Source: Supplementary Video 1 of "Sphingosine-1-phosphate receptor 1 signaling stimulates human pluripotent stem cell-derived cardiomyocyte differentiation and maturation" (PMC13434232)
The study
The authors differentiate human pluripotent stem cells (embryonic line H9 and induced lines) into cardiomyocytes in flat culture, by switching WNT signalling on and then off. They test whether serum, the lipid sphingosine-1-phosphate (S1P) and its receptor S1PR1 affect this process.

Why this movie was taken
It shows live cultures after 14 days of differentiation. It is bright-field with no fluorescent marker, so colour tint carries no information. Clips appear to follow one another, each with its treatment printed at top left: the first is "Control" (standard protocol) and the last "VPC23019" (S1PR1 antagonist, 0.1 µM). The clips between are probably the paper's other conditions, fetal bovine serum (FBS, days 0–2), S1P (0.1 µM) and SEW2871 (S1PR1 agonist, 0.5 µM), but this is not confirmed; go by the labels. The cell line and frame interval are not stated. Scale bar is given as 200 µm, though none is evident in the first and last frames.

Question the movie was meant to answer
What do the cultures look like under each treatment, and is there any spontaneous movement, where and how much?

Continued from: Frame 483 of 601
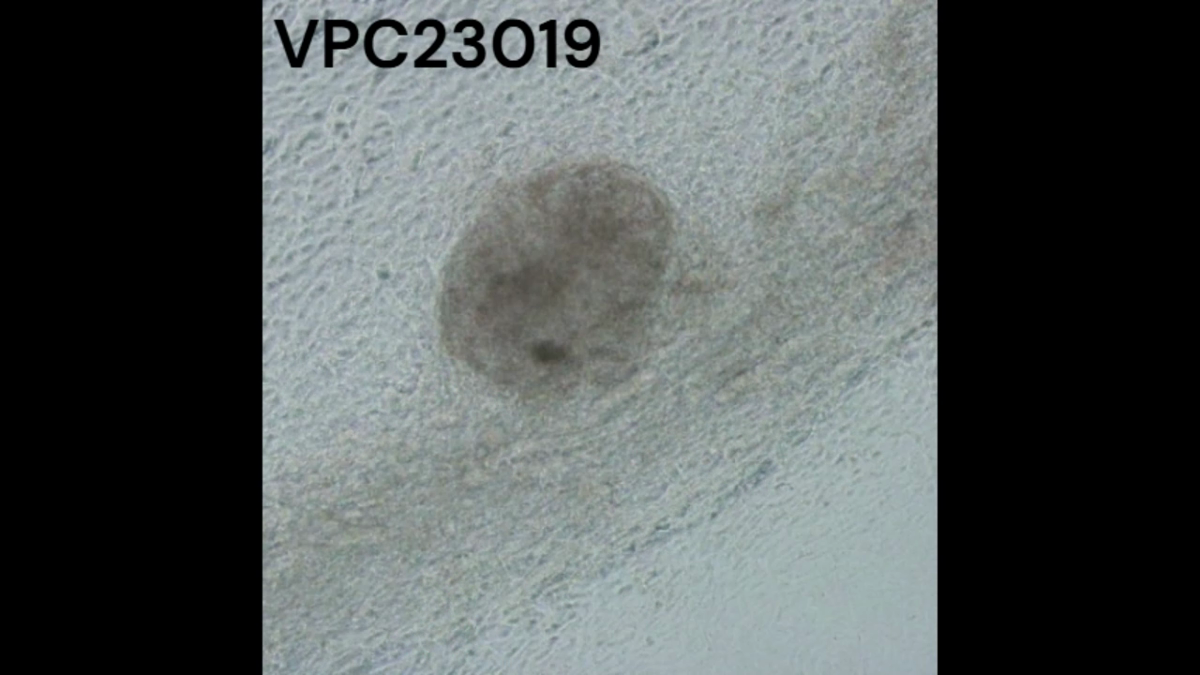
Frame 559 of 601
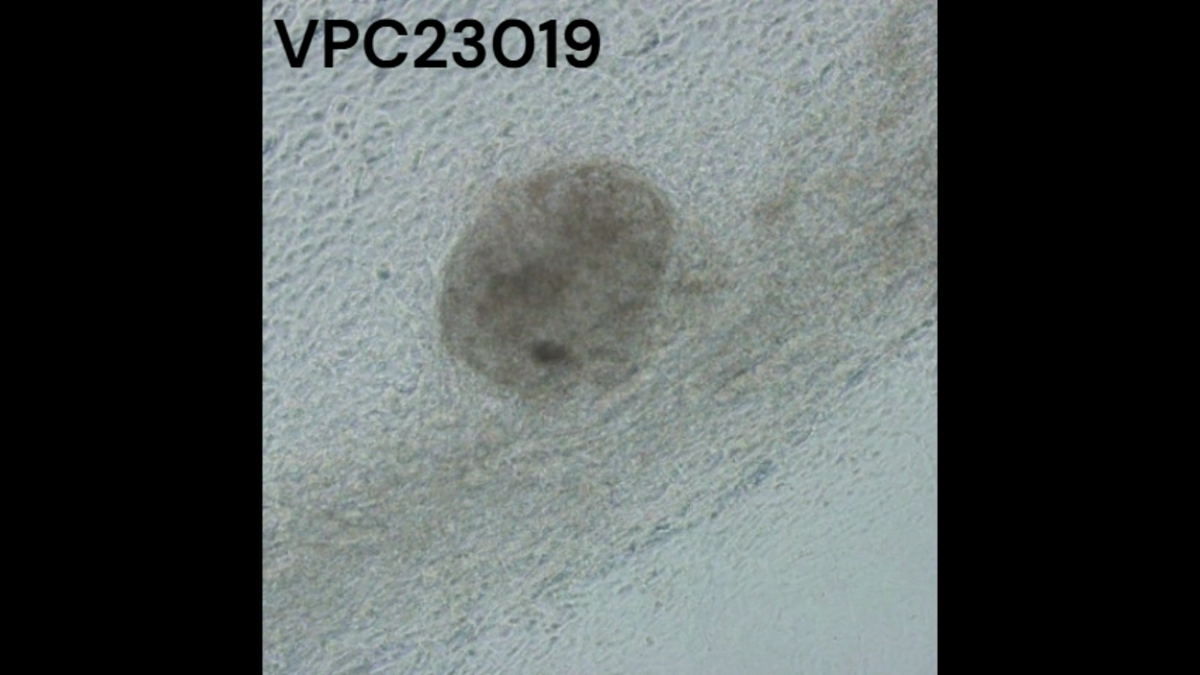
The VPC23019-treated culture beats: after a short still period the dense mass contracts three times, about 25 frames apart. Each time its rim draws in from all round within a few frames, by about 2% of its radius, the dark spot inside it is carried along, and everything recoils over the next ten frames or so. The small-celled layer and the aligned band are drawn toward the mass, less so with distance, while the very thin area beyond the band stays still. A stage jolt or focus change would not converge on one centre and spare the far field.

The mass very probably contains cardiomyocytes that shorten almost together, and most of the surrounding movement may be passive dragging. The far end of the band, however, shifts away from the mass for a frame or two just before each contraction. Some muscle may therefore fire there first and pass excitation along the band, which would make the band more than stretched matrix.

The mass beats more regularly than the control's spots and moves more of its field. S1PR1 blockade at this dose has therefore not abolished working muscle here, though one field cannot show whether there is less of it.

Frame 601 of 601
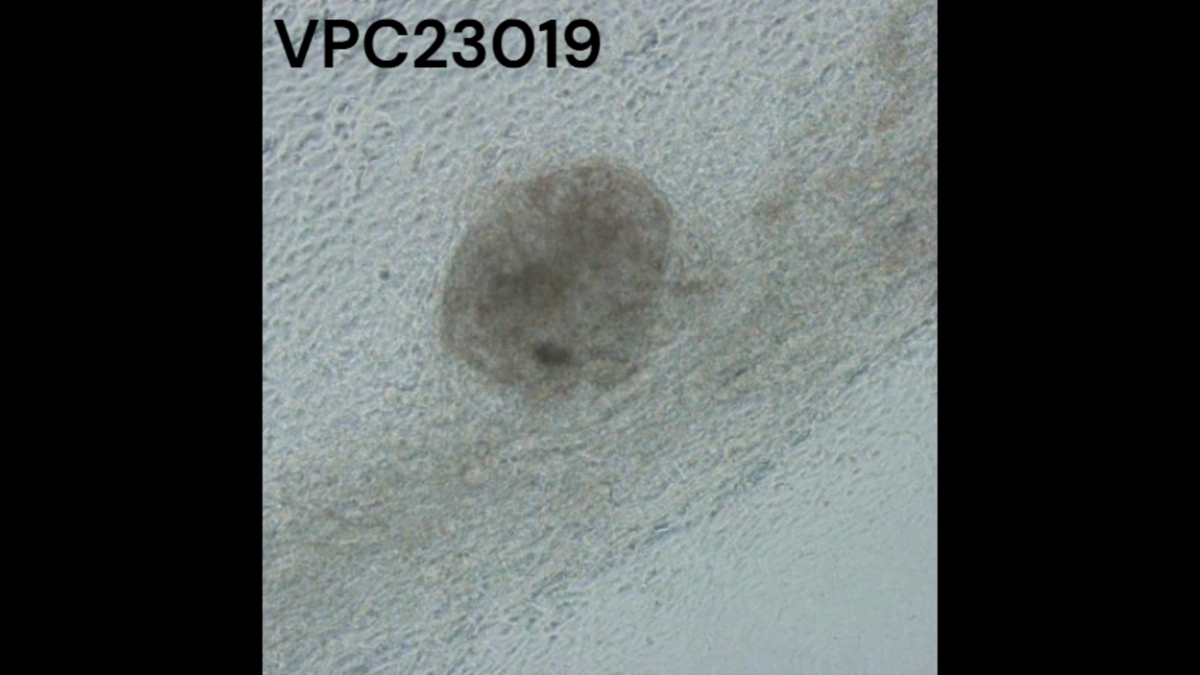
The dense mass in the VPC23019-treated culture contracts twice more, with the last contraction still held as the movie ends. The first starts about a dozen frames into the interval and relaxes fully; the second begins in the last few frames. Both repeat the earlier pattern: the rim draws in from all sides, the dark spot shifts with it, and the small-celled layer and the band are pulled toward the mass while the very thin area stays still. The far band again shifts away from the mass just before each contraction.

With five contractions at about 25-frame spacing, this is a steady, spontaneous rhythm and not an infrequent twitch. Calcium is probably released almost together through the mass, so it shortens as a unit, unlike the waves that crossed the serum, S1P and SEW2871 sheets. A compact mass is a short path, so excitation could cross it too quickly to show as a wave.

Less of this field moves than in those three sheets, but more than in the control. That order does not point simply to S1PR1, and single fields with different tissue shapes cannot settle how much muscle each treatment produced.

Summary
Day-14 cultures derived from pluripotent stem cells should contain cardiomyocytes, which shorten as calcium rises and recoil as it is cleared. Coupled cells can also drag passive neighbours. The five labelled clips show separate cultures, and all five beat spontaneously.

In the control (frames 1–117), a confluent layer stayed almost still while a round body and a distant small ring each twitched three times, mostly out of step. The FBS culture (119–241) formed a thick sheet with round patches of small cells; contraction waves crossed it from one border, about every 50 frames. The S1P sheet (243–361) was similar, with more and larger patches, and its wave went round through the upper sheet about every 35 frames. The SEW2871 sheet (363–481) carried waves from one border to the other about every 33 frames, with the largest movement of all. The VPC23019 culture (483–601) had a dense mass, an aligned band and thin cell layers; the mass contracted five times, about 25 frames apart, pulling its surroundings inward.

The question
The movie answers this largely. Tissue architecture is clear: a confluent layer in control (1), thick sheets with round patches under FBS, S1P and SEW2871 (155, 255, 453), and a dense mass beside thin layers under VPC23019 (601). Spontaneous movement is present in every clip. The part of the field that moved by more than about 0.3% of its width was some 4% in control, 26% under VPC23019, and 82–88% under FBS, S1P and SEW2871.

Rates in real time, force and muscle area cannot be given, because the frame interval and playback speeds are unknown and moving tissue includes dragged, passive cells. One field per treatment cannot establish an S1PR1 effect: the three serum or agonist fields move most, but the antagonist field moves more than the control.

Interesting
1. Round patches of distinct small cells recur in the FBS, S1P and SEW2871 sheets, and many stay nearly still while the tissue around them beats. They could be thin non-muscle windows left as muscle contracts into thicker tissue, or raised domes. In the companion lactate-enrichment movie, round areas in an S1P sheet look like gaps with loose debris, which favours windows. In the companion S1PR1-knockout movie, widespread movement again goes with a round-patch sheet. I am fairly sure of the pattern but not its origin. Confocal stacks with troponin T, stromal and pluripotency markers, plus imaging from earlier days, would test this.

2. Contraction travels in order across the FBS and SEW2871 sheets, and in the S1P sheet it seems to circle a small dark patch (243–361). The travelling order is secure; re-entry is a tentative reading, because repeated waves from the border could bend round the same spot. Contraction order need not match electrical order. Calcium or voltage imaging would decide, and blebbistatin, which stops contraction, would remove dragging.

3. In the control, two spots beat independently, whereas under VPC23019 one mass beats steadily and the far band shifts just before it. Poor coupling in the control is likely; a leading muscle source in the band is a guess. Calcium imaging with gap-junction staining would test both, and replicate wells with selective S1PR1 knockdown would show whether the mass and thin areas reflect receptor blockade or uneven differentiation.

